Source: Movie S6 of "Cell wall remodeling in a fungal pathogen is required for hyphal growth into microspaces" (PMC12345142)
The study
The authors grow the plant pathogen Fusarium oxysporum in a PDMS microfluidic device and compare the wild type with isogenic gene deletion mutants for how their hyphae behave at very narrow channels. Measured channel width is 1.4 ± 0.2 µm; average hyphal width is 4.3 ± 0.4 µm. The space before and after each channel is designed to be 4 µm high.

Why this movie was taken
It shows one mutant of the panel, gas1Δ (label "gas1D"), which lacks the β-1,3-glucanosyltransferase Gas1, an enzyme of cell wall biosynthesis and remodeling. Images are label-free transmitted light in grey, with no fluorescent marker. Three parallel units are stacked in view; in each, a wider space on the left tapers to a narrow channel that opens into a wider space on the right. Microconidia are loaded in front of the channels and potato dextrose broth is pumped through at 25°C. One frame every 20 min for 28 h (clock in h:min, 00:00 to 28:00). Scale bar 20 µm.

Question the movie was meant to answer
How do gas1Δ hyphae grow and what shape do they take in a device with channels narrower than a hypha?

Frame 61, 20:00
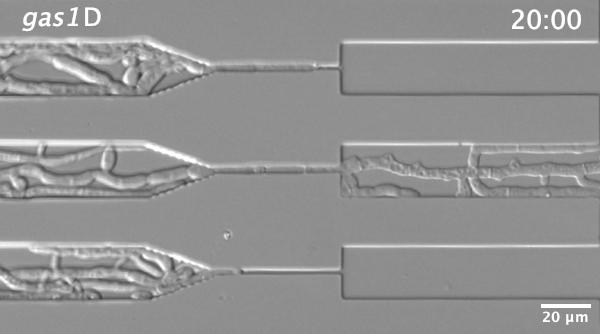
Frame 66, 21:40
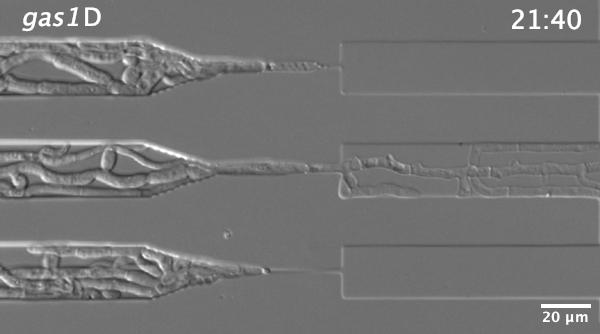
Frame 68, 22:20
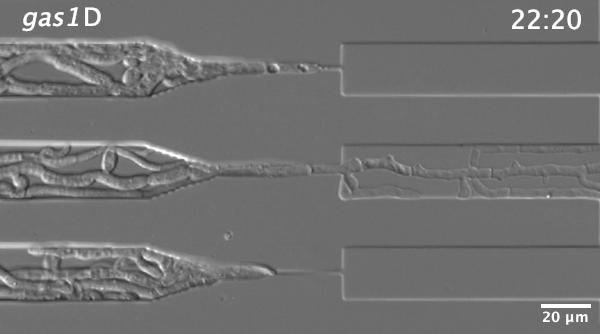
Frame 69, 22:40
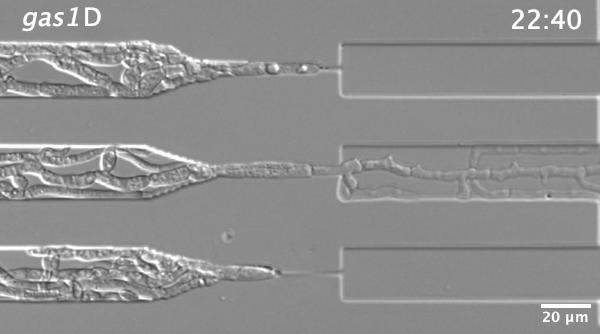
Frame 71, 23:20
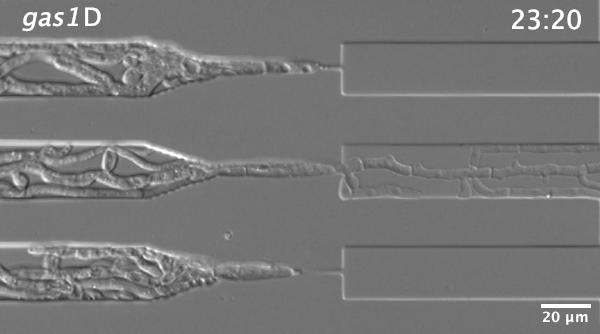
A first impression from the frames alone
All three occupied channels widen together after the far-side change, although the middle hypha had stayed thin for 10 h. Seen: the hypha in the middle channel is thin from about 10:00 to 20:00. The occupied parts of all three channels then become several micrometres wide over the next 1-3 h, whether the hypha had been there for 10 h, 2 h or less than 1 h. The wide region spreads inward as a wedge, blunt and bullet-like in the lower unit. Inference: time in the channel does not set the widening; a shared event does. Candidates are pump pressure building behind plugged channels, a pressure drop on the far side, turgor stretching the PDMS, or more cells wedging in; a second strand is seen in the upper channel at 25:20-26:20. This separates hydraulic opening of the device from hyphal force, which the notes treat mainly as turgor.

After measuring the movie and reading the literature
Squeezed fungal cells widen their channels late
In one movie of a fungus lacking a wall-building enzyme, all three squeezed threads forced their narrow channels wider at nearly the same hour near the channel mouths, soon after the fluid on the far side changed; one of them had been thin there for about nine hours, but whether pump pressure, cell pressure or extra threads did it was not tested.

What cannot be tested comes first: pressure, osmolarity and the number of hyphae in depth were not recorded, so the cause is open.

What is seen: all three gas1Δ hyphae widen their channels. With a measure that allows for contrast, empty channel reads about 3 µm. The middle stretch reads 4.2-4.6 µm from 14 to 19.7 h, 4.6 at 21.3 h and 7.5 at 22.3 h; the upper goes from 5.4 to 7.3 and the lower from 6.0 to 7.1 over the same hour. The middle hypha had been there 8-11 h, the others 1-4 h. So in 3 of 3 channels the near-mouth stretch reaches 6 µm at 21.3-22.0 h, and time in the channel cannot set all of it. Farther in they do not agree: the lower unit widens behind its tip until 26.7 h and distal stretches lag. A slow rise precedes the event in two units.

The far side changes first. Right-hand walls lose contrast from 19.7 h, reach zero at 21.0 h and reverse in 3 of 3 units, while the left wall keeps its sign; the fade is graded along the empty lower channel. I infer optically denser, perhaps concentrated, medium.

The first reader's hydraulic opening is possible but not shown (about 20%). For it: the shared timing. Against it: in the middle channel width drops by 1.7 µm near a septum that bulges toward the exit, as pressure inside one compartment would do. This is only 1 of 3 channels; the upper unit has no lasting step, and the middle one is gone by 24.7 h. In ck1Δ, 2 of 3 channels swell in septum-bounded stretches with near-empty left chambers and steady far walls, though only to 5.4-5.8 µm. Extra strands appear in 2 of 3 gas1Δ channels from about 23 h, after about 7 µm was reached, so they add to the width; hidden overlap earlier is not excluded.

None of 4 other movies repeats the sequence. The paper already reports channel expansion by gas1Δ, tsc2Δ and ck1Δ, credits turgor, and shows that high osmolarity narrows gas1Δ (Figs 1A, 2C, 4D). It does not mention the timing or the far-side change. Candida widens behind its tip in PDMS.

My reading is cell pressure plus crowding (about 60%), with a shared trigger for the timing about as likely as not. What is new is a coincidence in three channels of one movie, including one long-resident hypha. Logged inlet pressure, an outlet-only osmotic step and confocal wall staining would settle it.

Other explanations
A. Hydraulic opening by pump pressure behind plugged mouths: about 20% as main cause. For: syringe pump, mouths filled by about 20 h, 3 of 3 near-mouth stretches widen within about 1 h. Against: step at a septum in 1 of 3, lower channel ahead of the tip not opened, no visible fluid gap, far-side contrast never washes back. A plug could hold pressure off the distal channel, so the third and fourth points do not exclude it. Pressure unrecorded.
B. Extra hyphae as sole cause: about 20%. For: strands seen in 2 of 3 channels; paper reports several hyphae per channel. Against: about 7 µm was reached (22.3 h) before strands are resolved (23.0 h or later); overlap in depth not excluded.
C. Far-side osmotic change acting through the hypha: about 10%. For: order of events in the middle unit. Against: Fig 4D shows high osmolarity narrows gas1Δ, distal shrinkage not established.
D. PDMS delamination: about 5%, untestable in 2D.
E. Focus or threshold artefact: about 3%; two methods and sharp frames agree on the rise.
F. Time in channel alone: about 5%; delays were 8-11 h, 2-4 h and 1-2 h. Upper and lower on their own could still be on an entry schedule.
These causes can act together, so the percentages rank main causes and overlap.

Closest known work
Nearest: PMC12345142 (source, opened): same movie, strain and channel expansion, explained by turgor. Left as new: only the delay (1 hypha), the near-mouth coincidence (3 channels, 1 movie) and its order after the far-side reversal.
PMC8092280 (opened by keyword): same 1 µm device design; swelling at exit and osmotic rescue; passages read do not describe delayed widening inside.
PMC7488538 (opened by keyword): Candida hyphae in PDMS widen behind the tip (2.1 to 2.5-2.8 µm) with shorter compartments, turgor 1-3 MPa; differs in species, embedding and absence of a delay or far-side event.
Abstract only: PMC9599855 (PDMS pervaporation and deformation), PMC10673418 (PDMS channels enlarge under high-pressure flow), PMC5519613 and PMC10023807 (septal pore plugging).

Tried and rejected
Frame duplication: none. Focus or DIC-bias flip as cause of reversal: rejected, left wall keeps its sign. 
Withdrawn after a check: 'width steps at septa' in more than one gas1Δ channel (only 1 of 3); distal middle cell shrinking; ck1Δ swelling to 6.7-8.1 µm 'as much as' gas1Δ (fixed-threshold values; relative method gives 5.4-5.8 in 2 of 3 channels, third channel stays 2.9-3.8). 
Unreliable: fixed-threshold width in wt and fmk1Δ catches defocus fringes; tip arrival in the lower unit after contrast changed; relative width where contrast is under about 6 (lower empty channel 7.3-7.9 µm at 21.3-22.0 h with contrast 3), so the 'empty channel stays thin' reading rests on the other frames and on images. 
hog1Δ, chs5Δ and holographic movies were not opened. Searches found no identical report.

